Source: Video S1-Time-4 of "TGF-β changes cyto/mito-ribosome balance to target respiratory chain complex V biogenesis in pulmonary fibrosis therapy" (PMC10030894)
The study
The authors examine TGF-β and the mitochondrial respiratory chain complexes in patient blood, a bleomycin mouse model and cultured lung cells. In the matching figure, A549 cells (human alveolar epithelial line) were treated with different concentrations of TGF-β1 for 48 hours and imaged by structured illumination microscopy (OMX, ×60 oil-immersion objective).

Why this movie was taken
It is the fourth of five time-lapse files that accompany five 3D files, probably one per treatment condition. The TGF-β1 concentration for this file is not given in the text available, and the cell line is inferred from the figure. Single panel. Green marks mitochondria; the blue channel is not explained. The printed clock runs from 0 to 60 sec; the file has 200 frames, about 53 of them distinct. Scale bar 10 µm.

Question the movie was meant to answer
What do the mitochondria look like in a cell from this treatment series, and does their shape or arrangement change over one minute?

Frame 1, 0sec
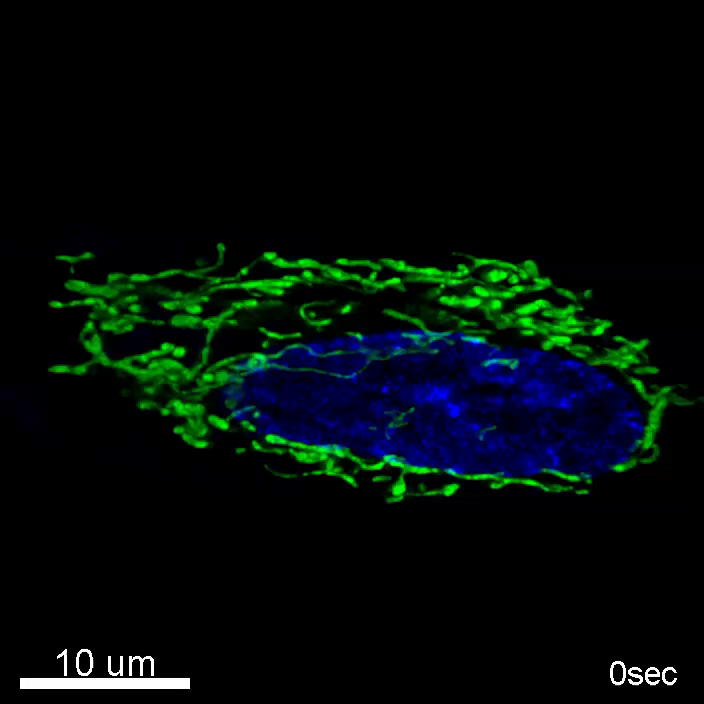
This cell, probably an A549 alveolar epithelial cell, is keeping its mitochondria in a mixed state, partly networked and partly in separate pieces, packed around one elongated nucleus about 25 µm long. The unexplained second channel is probably a DNA dye, since it fills an oval body with brighter, chromatin-like patches.

Mitochondria make ATP through the respiratory chain. In mammalian cells generally, mitofusins and OPA1 fuse them, DRP1 divides them, and motors move them along microtubules. TGF-β1 drives fibrotic signalling and in other work disturbs respiration and raises reactive oxygen species, which can tip the balance toward fission. The movie asks whether the network at this unstated dose remodels within a minute; any effect of a 48-hour treatment should already be present.

Long, thin tubules run parallel to the nucleus along the wider cytoplasmic side, and a single narrow layer hugs its opposite edge. Toward one nuclear end, many mitochondria are short, thick rods, with a few rounded or ring-like forms, suggesting local fragmentation or swelling, although tubules passing out of focus could also look short. Fine tubules crossing the nucleus probably lie above or beneath it. One frame cannot show fission, or tie these shapes to TGF-β1 without the untreated cell.

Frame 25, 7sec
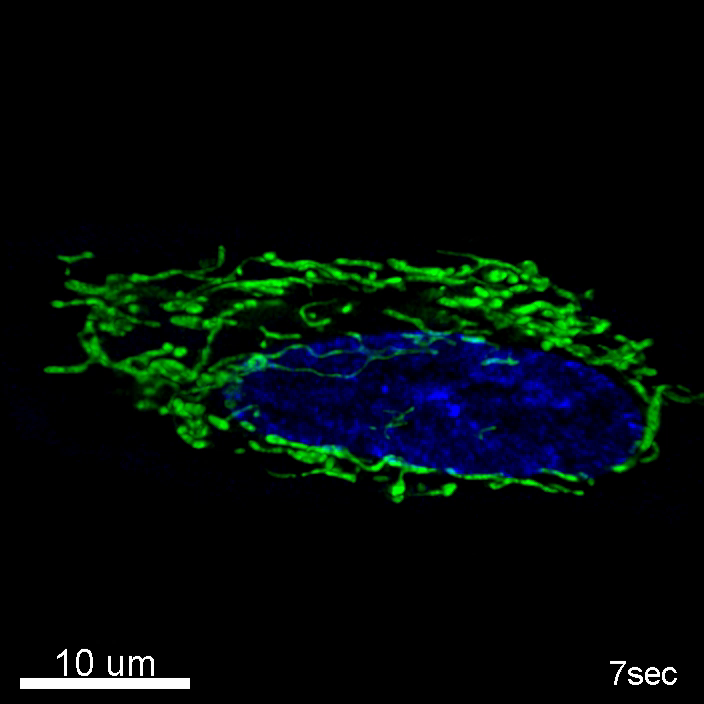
The mitochondria keep their overall arrangement over these seven seconds, while one thin tubule extends and other free parts flex. Along the outer edge of the wide cytoplasmic side, the tubule's free tip advances by roughly 0.8 µm, about 0.1 µm/s. A short mitochondrion overlying the nucleus gradually loses its hooked end and lies straighter, and a thin tubule beneath the opposite nuclear edge flattens. Another free tip beyond the nuclear end moves outward by roughly 0.3 µm. The bright patches in the nucleus hold their places, so these changes are not drift of the whole cell.

The outer tip is probably being pulled by a motor along a microtubule. Motor-driven runs in other cells often reach several tenths of a micrometre per second, so its net advance is slow, though it could also be tilting into focus. The smaller movements probably reflect slack tubules jostled by the cytoskeleton and cytoplasm. The thick rods and ring-like forms persist, so they are not momentary shapes. No division or fusion is clear, which suggests the mixed network predates the recording but does not show whether TGF-β1 caused it.

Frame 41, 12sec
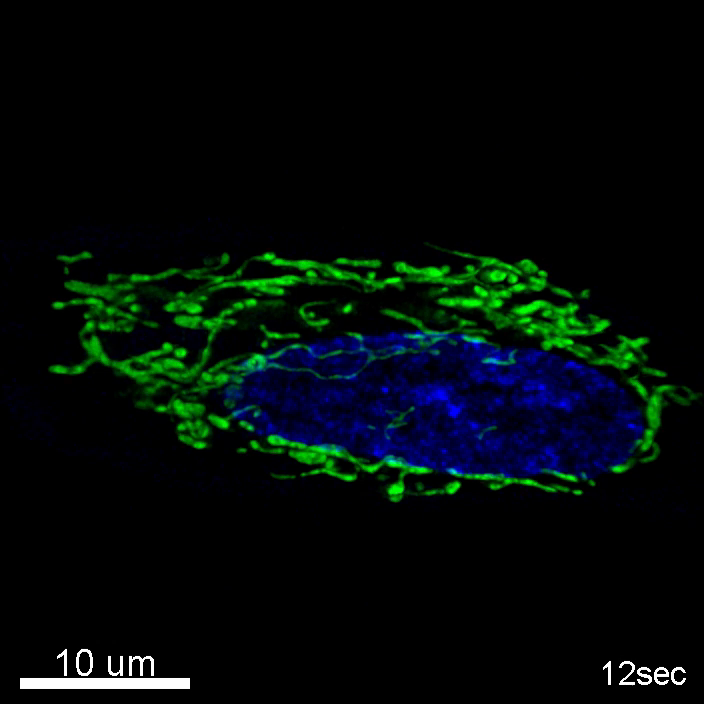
The mitochondria remain in the same mixed network, while a few slender free ends move independently. The short mitochondrion overlying the nucleus bends its end up again from about 10 to 11 seconds, so its earlier straightening was reversible flexing rather than a lasting shape change. Along the outer edge of the wide cytoplasmic side, one thin tubule extends by roughly 0.8 µm, with most of the advance late in the interval, and a free tip elsewhere on that side folds over into a small curl. Beyond one nuclear end, another tip draws back by about 0.3 µm.

Ends moving in different directions while the chromatin patches stay put argue against drift. The extending tubule, at about 0.15 µm/s on average, is probably being pulled by a motor along a microtubule, although entry into focus could add apparent length. A small bead now sits just off a tubule end beneath the nucleus, but a thin or out-of-focus neck could still join them, so fission is not established.

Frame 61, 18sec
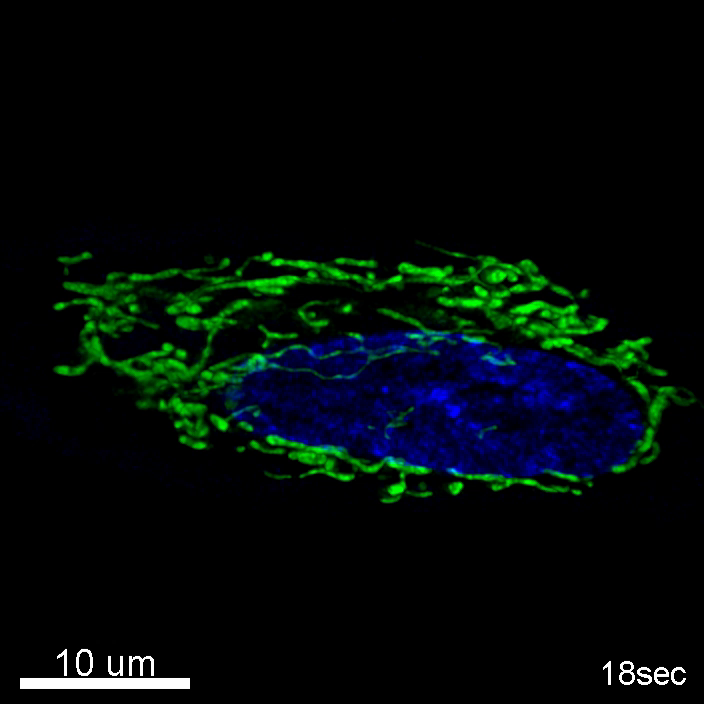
A thin mitochondrial bridge below the nucleus breaks, making this the best fission candidate so far. At 12 seconds a fine tubule still joined two swollen mitochondrial ends, and at 14 seconds only a faint strand is left. By 16 seconds the tubule stops short of one of them, leaving a compact body across a gap of roughly 0.8 µm that is still open, nearer 1 µm, at 18 seconds. The body barely moves at first, while the far end of the tubule shifts about 0.5 µm away from it, mostly as the strand is lost, which fits a stretched neck being cut and then recoiling. DRP1 probably does the cutting, often at ER contacts in other cells, but it is not labelled here. A tubule that was only touching the body and slid away, or a neck leaving the focal plane, could look the same. A slender tubule nearby on the same side also shows a gap, less clearly a division.

The outer tubule on the wide cytoplasmic side advances another half micrometre or so, supporting sustained pulling. The mitochondrion over the nucleus loses its hook again, then tilts, while the chromatin and main network hold still.

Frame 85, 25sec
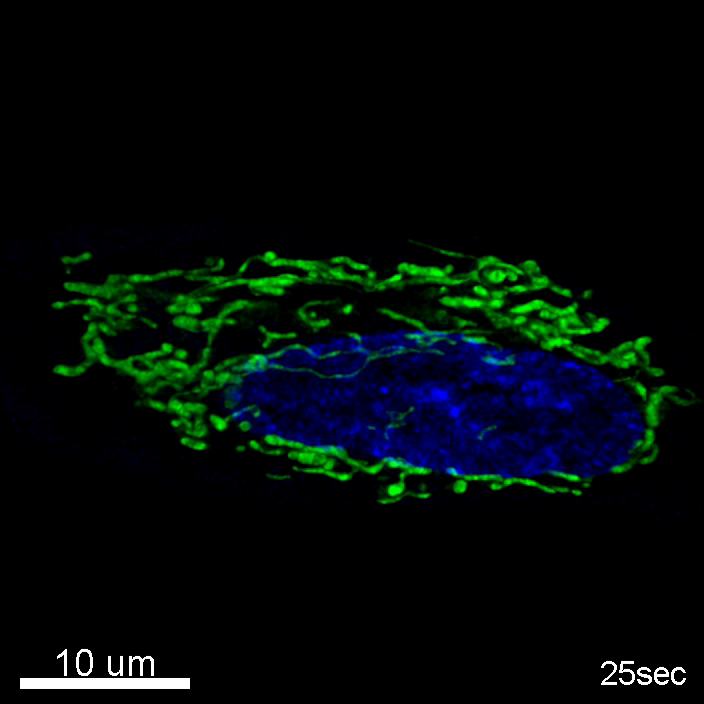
The rounded mitochondrion below the nucleus stays separate, strengthening the case that its bridge was cut by fission at about 15 seconds. It looks more nearly spherical by 25 seconds and shifts roughly 0.2 µm away from the old stub, which holds still, so the gap widens slightly. A piece no longer held by a neck would probably relax toward a sphere and move on its own, although a neck outside the focal plane remains possible. The slender tubule nearby still looks broken, but its two ends lie close together, so that division stays uncertain.

The long outer tubule on the wide cytoplasmic side gains another 0.4 µm, nearly all by 21 seconds, then almost stalls. Its motor may have paused or met resistance, or the tip may be leaving focus. The short mitochondria over the nucleus keep bending reversibly while the chromatin stays put. Most of the network is unchanged, so remodelling here is local; whether TGF-β1 alters its rate cannot be judged from one cell.

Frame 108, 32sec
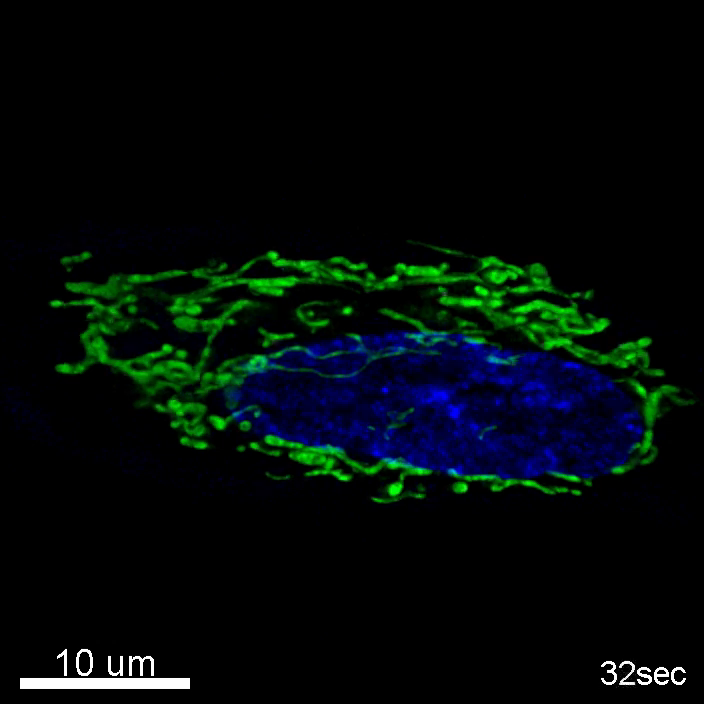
A bright, swollen stretch of mitochondrion leaves the end of its tubule, another candidate separation. In the outer cluster on the wide cytoplasmic side, away from the thick-rod end, it slides outward from about 27 seconds while the tubule behind it thins to a thread. By 30 to 32 seconds it lies end to end with a small fragment that was already isolated. Transport with a thinning neck, ending in fission, would explain this, although a separate mitochondrion sliding off the tubule could look the same. Two signal peaks remain, so contact is seen but fusion is not.

Below the nucleus, the slender tubule under the swollen mitochondrion shifts about 0.4 µm away from the rounded fragment, both ends moving the same way, so this looks like transport rather than growth. Near the thick-rod end, a thin tip draws back by roughly 0.7 µm, or leaves focus.

The rounded fragment stays detached, which still fits fission with no refusion over about 16 seconds. The long outer tubule remains stalled, so its earlier pull was intermittent. A junction of several tubules beyond the thick-rod end thickens and its small central gap closes, the first hint of swelling there; tubules closing up together could also do this.

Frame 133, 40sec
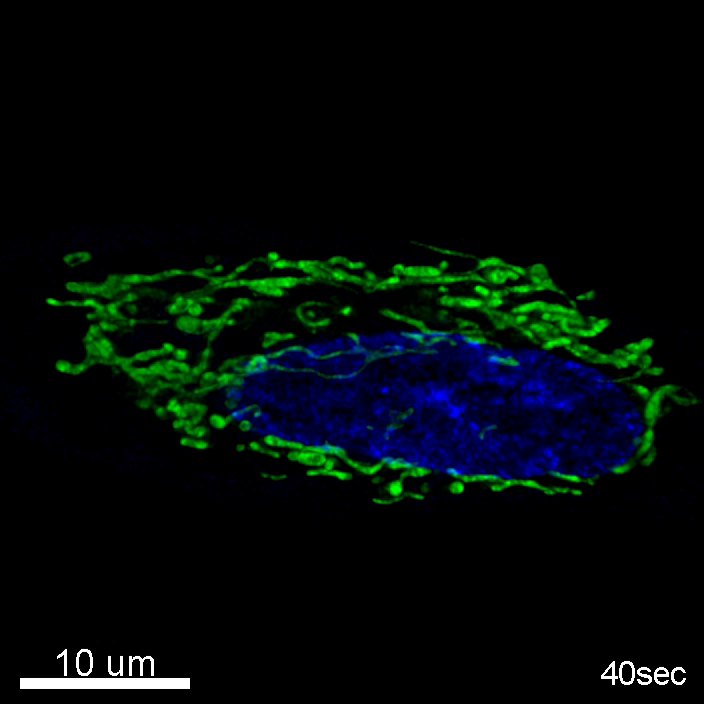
The mitochondria keep changing shape piece by piece, and the clearest case here makes a ring. At the far edge of the wide cytoplasmic side, an isolated bar that has carried a short stalk beneath it opens into a flattened loop from about 36 seconds. The stalk draws up against the bar as the loop forms, so the stalk probably closes one side of it, by bending or rotating; ring-like forms need not mean swelling. Nearby, a slack thin tubule straightens and reaches roughly 0.7 µm toward a swollen neighbour without clearly touching it.

The bright body that moved along the outer cluster is clear of its old tubule by 33 seconds and stays pressed against the isolated fragment. At that nuclear end, a fine thread that was a short stub over the nuclear edge lengthens by nearly 1 µm, mostly from 34 to 36 seconds, and now looks continuous with a hooked tubule of the outer cluster. It is probably being drawn out by a motor, although entry into focus could add length.

The rounded fragment drifts about 0.2 µm toward the swollen mitochondrion yet stays separate. The long outer tubule remains stalled, and the main network and chromatin hold still.

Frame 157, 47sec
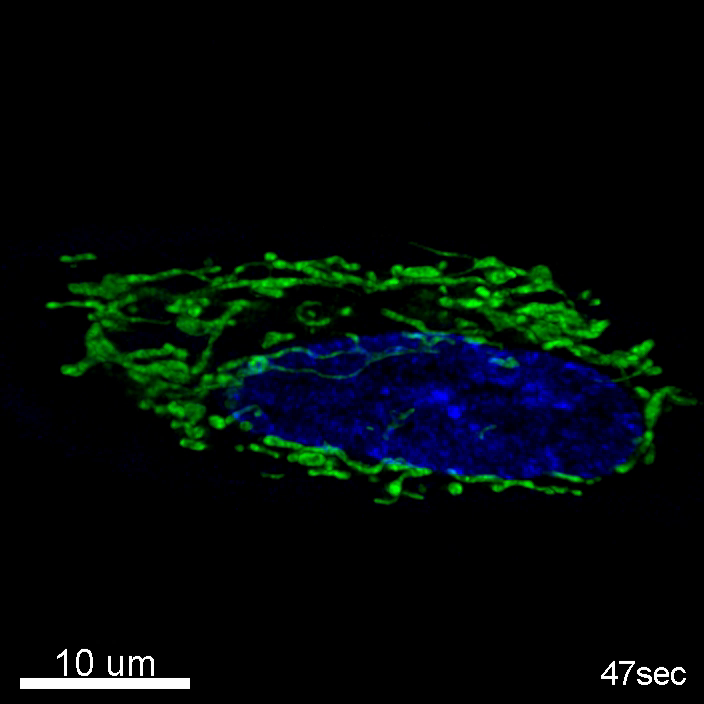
The mitochondria near the thick-rod end are thickening as well as moving. Their junction beyond that end becomes a broad mass about 1.3 µm across, and neighbouring rods there lose the dark spaces between them, while fine tubules over the nucleus keep their width and the chromatin stays sharp. Water entering the matrix would fit, perhaps from stress caused by the imaging light, although the label reports neither membrane potential nor volume.

At the outer edge toward the other nuclear end, the bright body and the fragment it had docked against come apart: the body swings round from about 42 seconds and is clear by 44, leaving centres roughly 0.8 µm apart. They were already two bodies, so this is a parting rather than a new division. In HeLa cells fusion soon followed by fission is common (PMC3359327), but brief contact explains this equally well.

The ring at the far cytoplasmic edge flattens back into a bar with a small piece beneath it, so it was a passing pose. The rod over the nucleus broadens from about 42 seconds, probably by folding or turning. The rounded fragment edges about 0.1 µm closer to the swollen mitochondrion without refusing. The fine thread persists, and a tubule from the outer cluster grows down across it.

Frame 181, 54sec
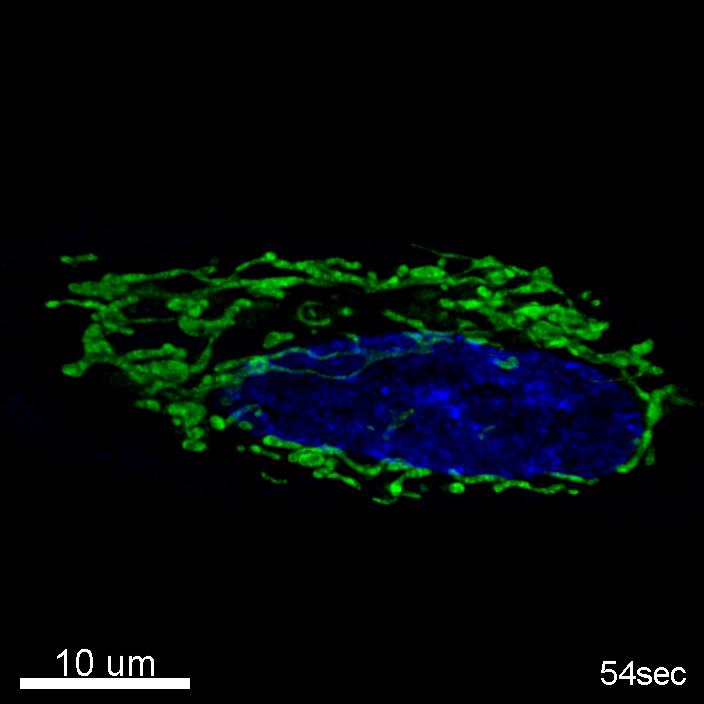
The mitochondria make one clear new contact at the thread-bearing end of the nucleus. There a thin tubule from the outer cluster, which had crossed the fine thread, reaches the mitochondrion hugging the nucleus by about 51 seconds and looks continuous with it at 54. Earlier only faint strands linked the two, and at 47 seconds a dark gap lay between them. This could be early fusion, but overlap or a change of focus could look the same, and no exchange of contents is visible. On the wide cytoplasmic side, near the thick-rod end, the straightened thin tubule now almost meets its swollen neighbour. That neighbour and the rod beside it form one curved outline, but they already touched at the start, so this is no new join.

Below the nucleus, a free tubule tip swings outward by nearly 1 µm, probably pulled or pushed by the cytoskeleton. The rod over the nucleus folds into a cup, supporting bending as the cause of its paler centre. The rounded fragment below the nucleus stays detached and the two parted bodies stay apart. The mitochondria near the thick-rod end stay thick and become dimmer, while the chromatin and main layout hold still.

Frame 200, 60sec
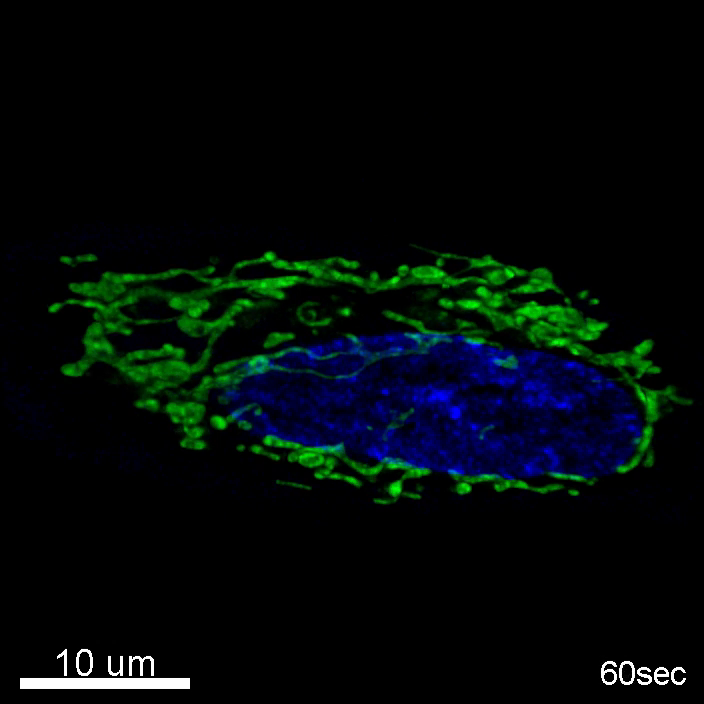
The mitochondria finish the minute with their layout intact, while the loose pieces make the largest moves. A short, separate mitochondrion below the nucleus, toward the thick-rod end, straightens and slides roughly 1 µm along the nuclear side, mostly after 57 seconds. Both its ends move the same way, so this is probably a burst of motor-driven transport, with straightening under tension.

The rounded fragment shifts about 0.4 µm away from the swollen mitochondrion and remains separate. Over roughly 45 seconds, that still favours fission without refusion. The two bodies at the outer edge also stay apart.

The join at the thread-bearing nuclear end lasts, supporting contact but not proving fusion. The fine thread beside it still reaches over the nucleus, though its link to the hooked tubule looks weaker. The cup over the nucleus closes into a compact body, consistent with further folding or rotation.

Two kinds of change therefore run together over the minute: local, often reversible movement, and a one-way thickening and dimming, strongest near the thick-rod end. Loss of focus explains the second poorly, because the chromatin and the thin tubules over the nucleus stay sharp. Mitochondrial swelling with bleaching or loss of the label is likelier. A TGF-β1 effect would need comparison with untreated cells.

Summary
Mitochondria make ATP, and in other cells their shape reflects a balance of fusion, fission, microtubule transport and tethering. This cell, probably an A549 cell, keeps a mixed population around a still nucleus: long tubules, thick rods and a few rings. Its overall layout lasts from 0 to 60 seconds while individual mitochondria remodel. A tubule on the wide cytoplasmic side extends by about 2.5 µm, nearly all in the first 21 seconds, then stalls, probably after a motor-driven pull. Below the nucleus, a thin bridge is lost between 14 and 16 seconds, leaving a rounded body that stays separate to the end; this is the strongest fission candidate. In the outer cluster, a bright body leaves its tubule at about 30 to 33 seconds, docks against a small fragment and parts from it by 44. Others hook, straighten or form passing loops. One new join appears at about 51 seconds, but fusion is unproven. From about 25 seconds the mitochondria also grow gradually thicker and dimmer, most of all at one end of the cell, so not all change is reversible flexing.

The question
The mitochondria are mixed in form, neither one continuous network nor fully fragmented, and they lie mainly on one side of the nucleus. The companion 3D reconstruction of this cell likewise shows long connected pieces beside many separate ones. Their arrangement barely changes in a minute, but their local shapes do. The frames at 0 and 60 seconds show the preserved layout and the thickening; those at 12 and 18 show the lost bridge, and those at 25, 32, 40 and 47 show the body that leaves its tubule, docks and parts. The movie answers the descriptive question fairly clearly, but its fission and fusion events only partly, because thin connections can leave focus and touching is not fusing. It cannot answer whether TGF-β1 caused these shapes: the dose is unstated, and one cell has no untreated comparison. In other lung epithelial cells TGF-β1 causes depolarisation, raised reactive oxygen species and fragmentation (PMC4364993).

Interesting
1. Mitochondria near the thick-rod end cover about 16% more area at 58 seconds than at 7, while the mitochondrial signal of the whole cell falls by about a sixth. Tubules over the nucleus keep their width and the chromatin its sharpness, which argues against simple focus loss. Cells in the first and fifth time-lapse files dim less and hardly widen, so this cell may be more sensitive. Light-induced swelling is a guess. Confidence is moderate for the change, low for its cause. Vary light dose, add a membrane-potential dye and compare unexposed cells.

2. A hooked mitochondrion near the nucleus curls around a small bright body, looks almost ring-like at 47 seconds and is a more open C by 60. It could be wrapping another organelle or simply bending. The curling is fairly sure, its meaning unsure. Image it in 3D with outer-membrane, lysosome and ER markers.

3. Tubules overlapping the nucleus are about 0.2 µm wide, against about 0.3 µm for most elsewhere, and some short pieces there hardly move from 0 to 60 seconds. They could be squeezed against the nuclear envelope or held in its grooves. Confidence is moderate for the pattern, low for the cause. Label lamin in 3D, then disrupt microtubules or candidate tethers.

